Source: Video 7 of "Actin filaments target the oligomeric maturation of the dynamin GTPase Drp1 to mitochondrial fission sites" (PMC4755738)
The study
The authors use live-cell microscopy of human U2OS osteosarcoma cells, together with purified proteins, to study how the dynamin-family GTPase Drp1 behaves on mitochondria and how this relates to mitochondrial fission.

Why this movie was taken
It is part of the higher-resolution description of Drp1 spots (puncta) and mitochondrial width, using 3D structured illumination microscopy (3D-SIM). The cells are a stable line expressing GFP-Drp1 (green), with the cells' own Drp1 partly suppressed by shRNA. They also transiently express Tom20-mCherry (red), which labels the outer mitochondrial membrane, so a mitochondrion can appear as a red outline. No drug treatment is mentioned for this movie. One merged panel shows a small region of a cell. Frames are 4.5 s apart, 10 frames, with the printed clock (min:sec) running from 00:00 to 00:40. Scale bar 1 µm. Whether each frame is a single optical section or a projection is not stated.

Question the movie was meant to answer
How do the Drp1 puncta and the outer membrane of the mitochondria beneath them change, if at all, in shape, size and position over time?

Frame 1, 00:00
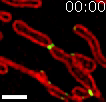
The outer mitochondrial membrane, marked by Tom20-mCherry, is the surface on which Drp1 does its work. Drp1 is a cytosolic dynamin-family GTPase that adaptors such as Mff recruit to this membrane, where it assembles into oligomers. From other work, these can wrap the tubule, and GTP hydrolysis tightens the assembly. ER and actin often help prepare the site, but neither is labelled here. The movie asks whether GFP-Drp1 assemblies and the membrane beneath them change together, or whether Drp1 can sit on a mitochondrion without narrowing it.

At this moment Drp1 is in several states of assembly. The largest cluster sits at a deep neck in the central mitochondrion, as a brighter and a dimmer spot side by side across it. This pair is probably two parts of one collar around the tubule, though separate oligomers are possible. The tubule is roughly 0.4–0.5 µm wide on the upper side and tapers sharply into the neck, where I cannot tell whether the membranes are still continuous. A second bright, elongated assembly lies lower down where mitochondria crowd together, so its host is unclear. Smaller, dimmer puncta dot membrane sides and one rounded tip, several without an obvious pinch, so Drp1 binding alone does not predict constriction. One frame cannot show whether the neck preceded Drp1.

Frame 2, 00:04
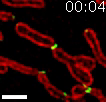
Drp1 is remodelling at several sites within one frame interval, while its larger assemblies stay with their membranes. At the central neck the two Drp1 spots have become a more continuous bar, and they shifted about 0.15 µm together with the mitochondrion, so this assembly is anchored there. The tubule ends on either side look blunter, but a thin connection could still be unresolved.

The clearest change is in the lower crowd. The assembly there has become lobed, and the outer membrane above it, which ran on past it before, now closes into a rounded end, with a separate-looking segment beyond. This suggests constriction or division, although mitochondria moving through the focal plane could look similar. On the lower-left tubule, a small punctum has lengthened into a bar across a newly narrowed junction, probably by Drp1 addition or merging.

Not all Drp1 matures: one side punctum vanished without leaving a pinch, while another rode its moving mitochondrial tip.

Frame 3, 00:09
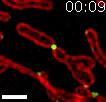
At the central neck, Drp1 is compacting. The two-part bar has become one bright, round spot about 0.2 µm across, with both mitochondrial ends still pressed against it. This fits a collar tightening or consolidating around the tubule, though a tilted collar could look similar. The ends have not moved apart, so fission is not shown.

The lower crowd holds at least two independent assemblies. The small one stays on the rounded mitochondrial end, while the large one moves about 0.3 µm away, now between the small round profile and the segment beyond. That corrects my reading of a single division site: the large assembly probably belongs to a neighbouring mitochondrion.

On the lower-left tubule, the Drp1 bar has shrunk to a spot on one side and the outer membrane looks continuous past it, so that assembly seems to be reversing without division. Below the central neck, the tubule narrows at a waist lacking visible Drp1, unless overlapping mitochondria create that outline.

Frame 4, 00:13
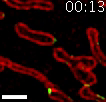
The central mitochondrion has divided, or at least its two halves have come apart. The collar that was compact 4.5 s ago is gone, and two closed, rounded outer-membrane ends now face each other across about 0.1 µm. A tether outside the focal plane can't be excluded. Only a dim Drp1 cap remains, on the upper daughter's tip, with about a fifth of the collar's signal and none visible on the other. That tip's outline is still sharp, so much of the collar has probably come apart, but some Drp1 could lie just out of plane. So here Drp1 compacted first, then the membranes parted.

At the waist below, faint Drp1 puncta now flank the narrowing, perhaps recruitment to an already narrow site, though they are near background. In the lower crowd, the small assembly has flattened into a bar between the rounded end and its neighbour. The large one has moved about 0.25 µm farther along that neighbour, drawn out along its walls, while the bar barely moved. The outer membrane runs on beneath it, so this Drp1 is probably sliding along an uncut mitochondrion.

On the lower-left tubule, a bright assembly sits about 0.8 µm further along, with about three times the signal of the earlier spot. The tubule's junction with its neighbour stayed put, so carriage by the mitochondrion is unlikely: Drp1 may have slid and grown, or a separate assembly has formed or come into focus.

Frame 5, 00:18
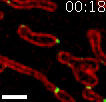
The central division is holding: the two daughters' closed ends have moved from about 0.1 to 0.3 µm apart, even as the surrounding mitochondria shift together. The Drp1 cap on the upper daughter's tip has brightened to roughly two-fifths of the collar's signal before separation and moves with the tip, while the other daughter's end carries only a faint trace. Either Drp1 has re-accumulated on the upper tip, or part of the assembly was briefly out of focus. Either way, Drp1 can stay on a mitochondrial tip after the membranes part. In other work on tagged Drp1 in these cells, the assembly split about equally between the daughters (PMC13364638), so the sharing here looks uneven.

On the lower-left tubule, the bright assembly now sits in a neck, with the outer membrane tapering into it from one side and a rounded end beyond. This could be a new constriction, but rotation or overlap might also bring the neck into view, and division isn't shown.

The bar in the lower crowd stays between its two membranes as they move, suggesting stable attachment. At the waist, one faint punctum persists while its partner has moved away or been replaced. The waist hasn't clearly tightened, so recruitment there remains tentative.

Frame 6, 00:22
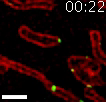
The lower daughter has drawn back from the division site, widening the gap from about 0.3 to 0.6 µm and strengthening the case for completed fission. Its knob-like head and waist have merged into one broad, rounded end, perhaps as membrane tension relaxed or the organelle was pulled back, though a shift in focal plane could contribute. The Drp1 cap stays on the upper daughter's tip, now more compact.

The waist opened even as one Drp1 punctum on its side became brighter and rounder. That argues against my suggestion of a second constriction forming there: Drp1 can accumulate without narrowing the membrane. The bar in the lower crowd also persists between its two membranes.

On the lower-left tubule, the large assembly has become more rounded and moved about 0.15 µm with its mitochondrion, suggesting consolidation while anchored. The segments on either side remain together, and outer membrane may run beneath it, so neither division nor further tightening is clear.

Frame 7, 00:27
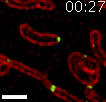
Drp1 at the lower daughter is turning over without cutting the membrane. The bright punctum on its side is gone, leaving smooth outer membrane with no pinch, so that assembly probably came apart unproductively, unless it left the focal plane. A dimmer punctum on the opposite flank persists and moves with the membrane. The daughter itself now has a nearly closed oval outline, probably from relaxation and rounding, although the bright membrane inside it could be a fold or an overlapping mitochondrion.

This oval narrows to a point at the lower Drp1 bar, which still lies between it and the neighbour below. The bar could mark a neck or a tip left by an earlier division; blurred membrane beneath it prevents a choice.

The upper daughter's Drp1 cap is brighter and spans its blunt tip about 14 s after separation, so it is not simply disassembling. On the lower-left tubule, the large assembly looks slightly two-lobed but remains anchored, with no division. A faint punctum has appeared further back, where that tubule meets another mitochondrion.

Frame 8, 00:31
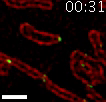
On the lower-left tubule, Drp1 is being redistributed without division. The large assembly that had been anchored for several frames is gone from its site, and the outer membrane there now runs on as two open, parallel walls, so it probably came apart or left the focal plane without cutting. Two dim puncta now straddle a narrowing about 0.5 µm back along the tubule. They could be remnants that slid there or a new collar, but the punctum at the tubule junction stayed in place, which argues against the whole tubule sliding.

That junction punctum has become bright and elongated within 4.5 s, probably by Drp1 addition or merging; its growth while others faded rules out bleaching as the whole explanation. No pinch is evident there yet.

Inside the lower daughter's oval, a smaller ring of outer membrane carries a clearer Drp1 punctum, favouring an overlapping mitochondrion over a fold. The lower bar is thinner but still at the pointed end, and the upper daughter keeps its cap about 18 s after separation.

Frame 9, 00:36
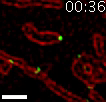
Drp1 is again concentrating on the lower-left tubule without visibly cutting it. The two dim puncta that straddled its narrowing are gone, and a bright, bent assembly sits about 0.4 µm nearer the junction. They may have slid along the membrane and merged, or a new oligomer may have formed. The junction punctum moved only about 0.1 µm, in the opposite direction, so movement of the whole tubule is unlikely. The new assembly crosses one side of the tubule, while outer membrane continues along the other. The junction punctum has dimmed without a pinch.

The upper daughter's Drp1 cap is rounder and brighter about 23 s after separation, so this tip retains or recruits Drp1 after division. On the lower daughter's shoulder, one stronger punctum replaces two faint ones, again without a neck, while Drp1 on the enclosed ring fades.

The tapered neighbour above it has lost its side punctum and now has a closed lower end. No Drp1 marks that end, so a focal shift is as plausible as division.

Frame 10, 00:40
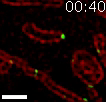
The upper daughter still carries its Drp1 cap about 27 s after separation, and the cap moved roughly 0.13 µm together with the tip. Drp1 therefore outlasts membrane separation here; whether the same molecules stay or new ones replace them can't be told from this movie.

On the lower-left tubule, the bent assembly has resolved into a brighter and a dimmer spot on opposite sides, nearly in line across the tubule. This resembles the pair at the central neck before division, so it is probably a collar, but the membrane beneath is not deeply pinched and no cut follows before the movie ends. The junction punctum has faded further, still without a pinch.

The lower daughter now has a fuller oval outline. Its shoulder punctum is replaced by a dimmer one about 0.3 µm away, while the bar at its pointed end persists. Drp1 is back at the lower end of the tapered neighbour, where membrane again seems to continue, so the closed end at 00:36 was more likely a focal shift than division.

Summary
Cytosolic Drp1 assembles on the outer mitochondrial membrane. From other work, adaptors recruit it and GTP hydrolysis tightens its oligomers around the tubule. Here, a two-part Drp1 assembly already sat at a deep neck in the central mitochondrion at 00:00, became a bar by 00:04 and compacted into one round spot by 00:09. By 00:13 the two ends had closed and parted by about 0.1 µm. The gap widened to about 0.6 µm by 00:22, consistent with completed fission. A Drp1 cap stayed on the upper daughter's tip until 00:40, while the lower daughter lost its narrow head and waist and became oval.

Elsewhere, Drp1 assembled, moved and disappeared without a clear cut. On the lower-left tubule, a large assembly present from 00:13 was gone by 00:31, and another spanned the tubule at 00:40. In the lower crowd, a large assembly left along the neighbouring mitochondrion (00:04–00:13). The adjoining field of the same recording (the study's Video 10) shows it continuing along that uncut mitochondrion, about 0.8 µm from 00:09 to 00:40 relative to the bar at its tip. That bar, at the lower daughter's pointed end, persisted from 00:04 to 00:40. Drp1 assembly is therefore dynamic and only sometimes followed by division.

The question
The movie answers this partly. At the central site, Drp1 changed from a pair to a bar to a compact spot (00:00–00:09), moving with its mitochondrion, and the membranes parted by 00:13. The neck was already deep at 00:00, so the movie can't show whether Drp1 made it, and stepwise narrowing at that neck isn't resolved. At other sites, puncta grew, moved or vanished over membrane that stayed wide (00:22–00:31), so Drp1 can bind without constricting. It can also remain after separation (00:18–00:40). One clear division, a possible second in the lower crowd (00:00–00:04), 4.5 s sampling and possible focal shifts limit the conclusion.

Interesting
1. Strong Drp1 signal stayed on only one daughter; the other showed at most a faint trace at its end. The cap fell to about a fifth of the collar's signal at 00:13, then recovered unevenly to more than half by 00:36–00:40, although Tom20-mCherry faded. Other work found about equal sharing and Drp1 trapped at curved tips (PMC13364638). The tip may recruit new Drp1, or Drp1 rotating around it may pass through focus. GFP-tagged Drp1 can also form unusually stable oligomers (PMC7479153), so native Drp1 might leave sooner. Persistence is well supported for this event; recruitment is tentative. Bleaching the cap and measuring recovery, with Mff labelled and an endogenous small tag, would test it.

2. The lower daughter lost its waist and rounded within about 10 s of separation. Division may have released membrane tension, or the organelle may have rotated or overlapped another. I am moderately sure of the shape change, not its cause. Fast volumetric imaging with a matrix marker and a tension probe would help.

3. Drp1 on the lower-left tubule reappeared nearer the junction (00:31–00:40), while the junction punctum moved little. Sliding is plausible, since the neighbouring assembly in the same recording clearly travels and Drp1 oligomers diffuse along mitochondria in other work (PMC13364638). Its signal fell sharply at 00:31, however, so disassembly and reformation, or a focal change, remain possible. Subsecond imaging with sparse photoactivated Drp1 would separate them; a GTPase mutant would test the need for hydrolysis.

